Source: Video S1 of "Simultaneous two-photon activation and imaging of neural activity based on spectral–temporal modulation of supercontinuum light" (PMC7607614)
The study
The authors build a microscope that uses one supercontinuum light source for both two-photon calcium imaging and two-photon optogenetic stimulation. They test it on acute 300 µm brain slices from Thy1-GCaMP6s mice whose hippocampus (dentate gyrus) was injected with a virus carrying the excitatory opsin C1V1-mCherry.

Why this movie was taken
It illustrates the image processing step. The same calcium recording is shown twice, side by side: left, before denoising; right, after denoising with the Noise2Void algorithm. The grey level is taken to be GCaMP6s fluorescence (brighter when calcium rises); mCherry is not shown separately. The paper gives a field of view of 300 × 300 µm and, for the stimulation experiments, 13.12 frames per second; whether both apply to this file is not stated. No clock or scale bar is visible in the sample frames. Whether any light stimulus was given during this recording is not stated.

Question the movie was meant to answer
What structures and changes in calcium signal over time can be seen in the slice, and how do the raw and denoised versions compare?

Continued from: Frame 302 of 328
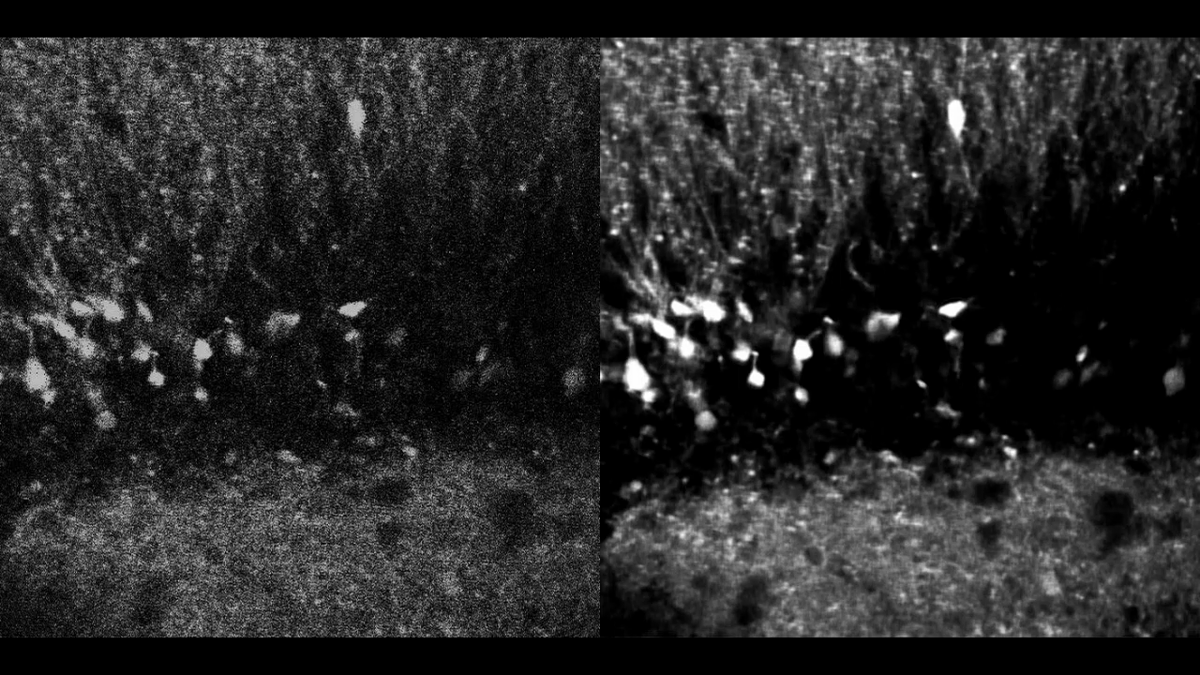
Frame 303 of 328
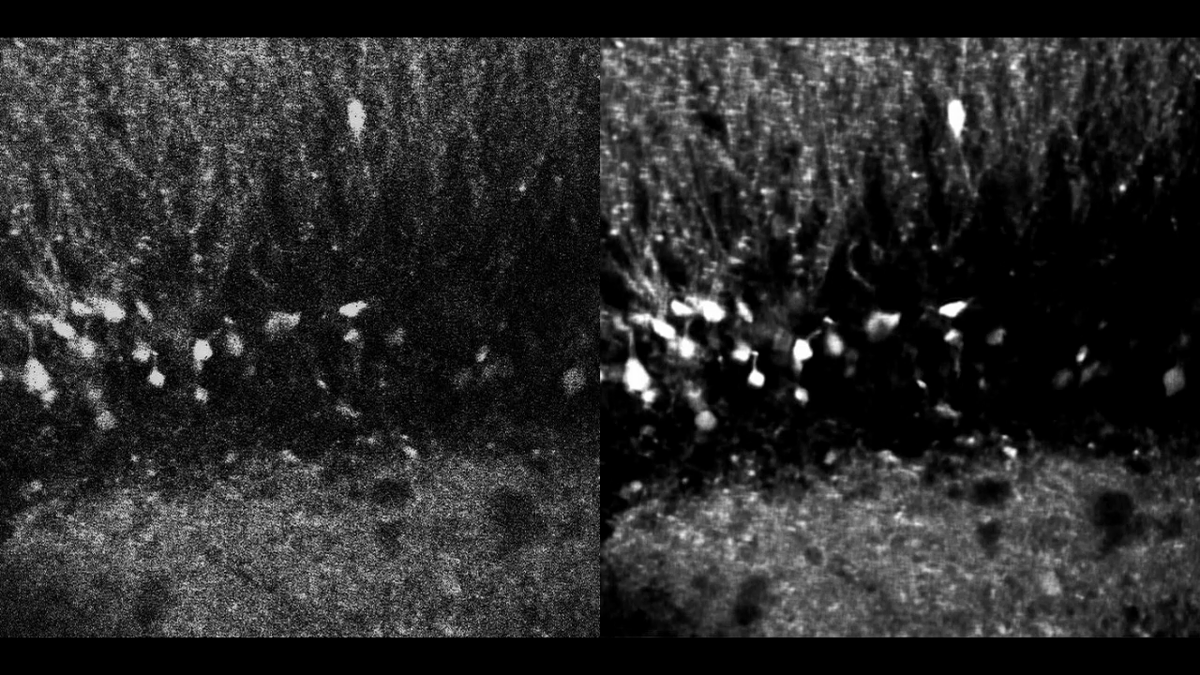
The labelled neurons show no calcium change that stands clear of noise across this single frame, about 76 ms at the paper's frame rate. A strong burst would barely have begun to brighten GCaMP6s in that time, so this does not rule out a spike just fired. The small soma beside the bright elongated cell keeps its raised signal in both versions, and no neighbour joins it.

In the raw image the somata, dendrites and hilar felt all lighten together, with the brightest cells again sharing one flat grey, while the denoised cells hold level. This reverses the dimming at frame 302 and again fits rescaling better than calcium entering every compartment at once. The dark pinpricks inside the largest raw soma are much too small to be a nucleus and are probably noise falling below the clipping level, so they do not show whether GCaMP6s is excluded from it.

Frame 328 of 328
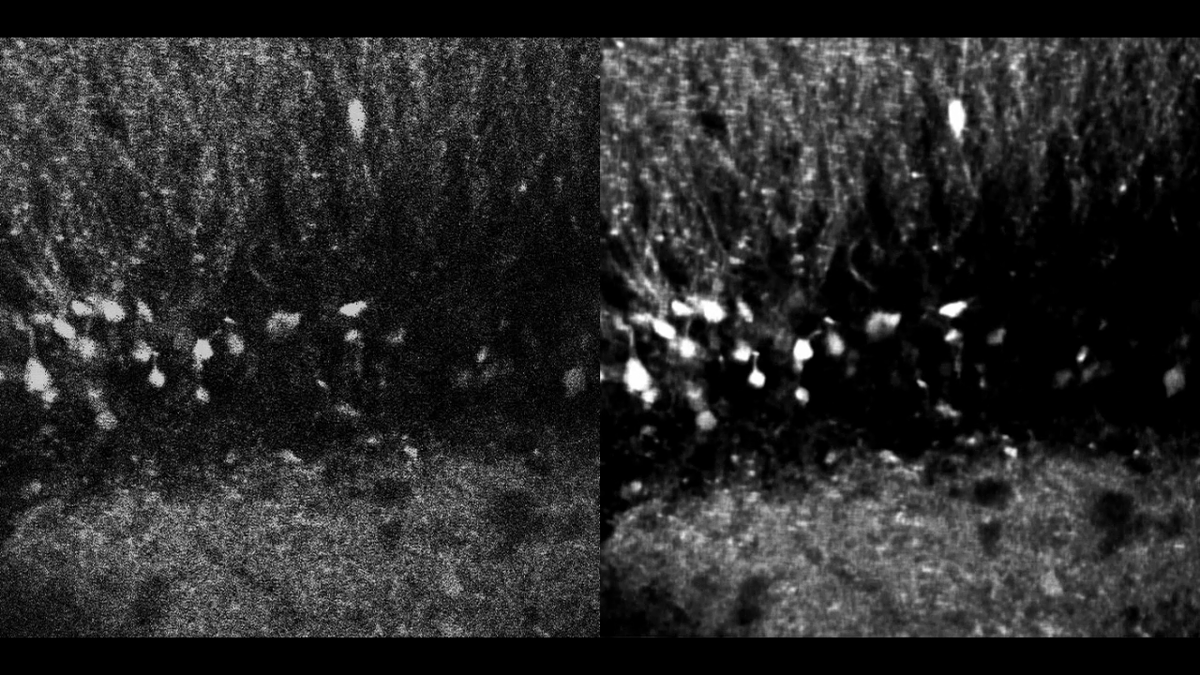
The dim soma beside the largest bright cell begins to recover: over this last 1.9 s at the paper's frame rate it loses about a seventh of its raw signal, though it remains more than twice as bright as at the start. Pumps slowly clearing calcium would fit, and so would movement out of focus, since the tissue slides part of the way back sideways over the same frames and several structures in the dense cluster brighten slightly as it does.

The small soma beside the bright elongated cell is still raised some 22 s after it appeared, having lost less than a fifth of its rise, and the movie stops before any recovery. Steady low-rate firing or poor calcium clearance could explain this; a small focus shift is less likely but not excluded. No soma starts a clear transient here, and dendrites and hilar felt show no coordinated rise. That fits the sparse firing known for granule cells, but single spikes, weak synaptic input and activity in clipped cells could all be missed. The whole-field raw flicker continues while the denoised cells hold level; denoising helps most in tracing moderately bright somata and dendrites, and it added no false calcium event.

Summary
Granule cells of the dentate gyrus, if that is the region shown, receive entorhinal input on molecular-layer dendrites and signal through the hilus to CA3. Spikes let calcium in through voltage-gated channels; calcium binding brightens GCaMP6s, which then dims slowly. In other work these cells are very negative at rest and nearly silent in slices (PMC3540408).

Here most labelled cells were quiet, but several changed independently. Times assume 13.12 frames per second, giving about 25 s. A small soma beside the bright elongated cell began to brighten near frame 31, reached nearly three times its starting signal by about frame 49, and stayed raised to frame 328, losing under a fifth of its rise. Its dendrites brightened with it. A dim oval cell in the dense cluster gave a true transient, with peaks near frames 60 and 75 and recovery by about frame 105. A dim soma beside the largest bright cell rose slowly from about frame 125 to 205, nearly threefold, and began to fall near the end. A dendrite in the cluster stepped up with the first soma. Slower changes in the cluster went both ways. Dendrites and hilar felt never rose together. Whole-field raw flicker was probably rescaling or illumination.

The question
The movie answers this partly. Granule-layer somata, molecular-layer dendrites, a spindle-shaped cell and the hilar felt are clear from frame 1 to 328. Calcium dynamics are visible in a few cells: compare frames 1 and 65 for the first soma, 45, 75 and 110 for the transient, 110 and 230 for the slow rise. Spontaneous and light-evoked activity cannot be told apart, and clipped somata could hide more.

All three main events appear in both versions, so denoising did not invent them. It makes moderately bright somata and dendrites easier to follow. It also has costs: the first soma's dendrites and faint neighbouring cells, which emerge when raw frames are averaged, are nearly black after denoising, and its grain is shared between adjacent frames, so fast timing is blurred.

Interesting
1. One soma and its dendrites step up and stay up, while another cell recovers within seconds. Sustained firing or poor calcium clearance could hold the first; I am confident of the contrast, unsure of the cause. A focus shift is less likely, because adjacent somata did not change and a later sideways shift of similar size left it level. Cell-attached recording with imaging would reveal spikes; a calcium-independent red marker would test drift.

2. Averaging the raw frames shows dim ring-shaped cells with dark centres in the granule layer, as expected when GCaMP6s stays out of the nucleus. Two brighter, unclipped somata look filled instead. In other slices GCaMP-filled neurons were linked to injury and did not join evoked activity (PMC11232372). Blur in depth is an alternative. A viability dye and a z-stack would test this.

3. The slow threefold rise at the edge of the cluster could be gradual calcium overload or slow tissue drift; its neighbours changed in opposite directions, so I am unsure. The same red marker or repeated z-stacks would decide.

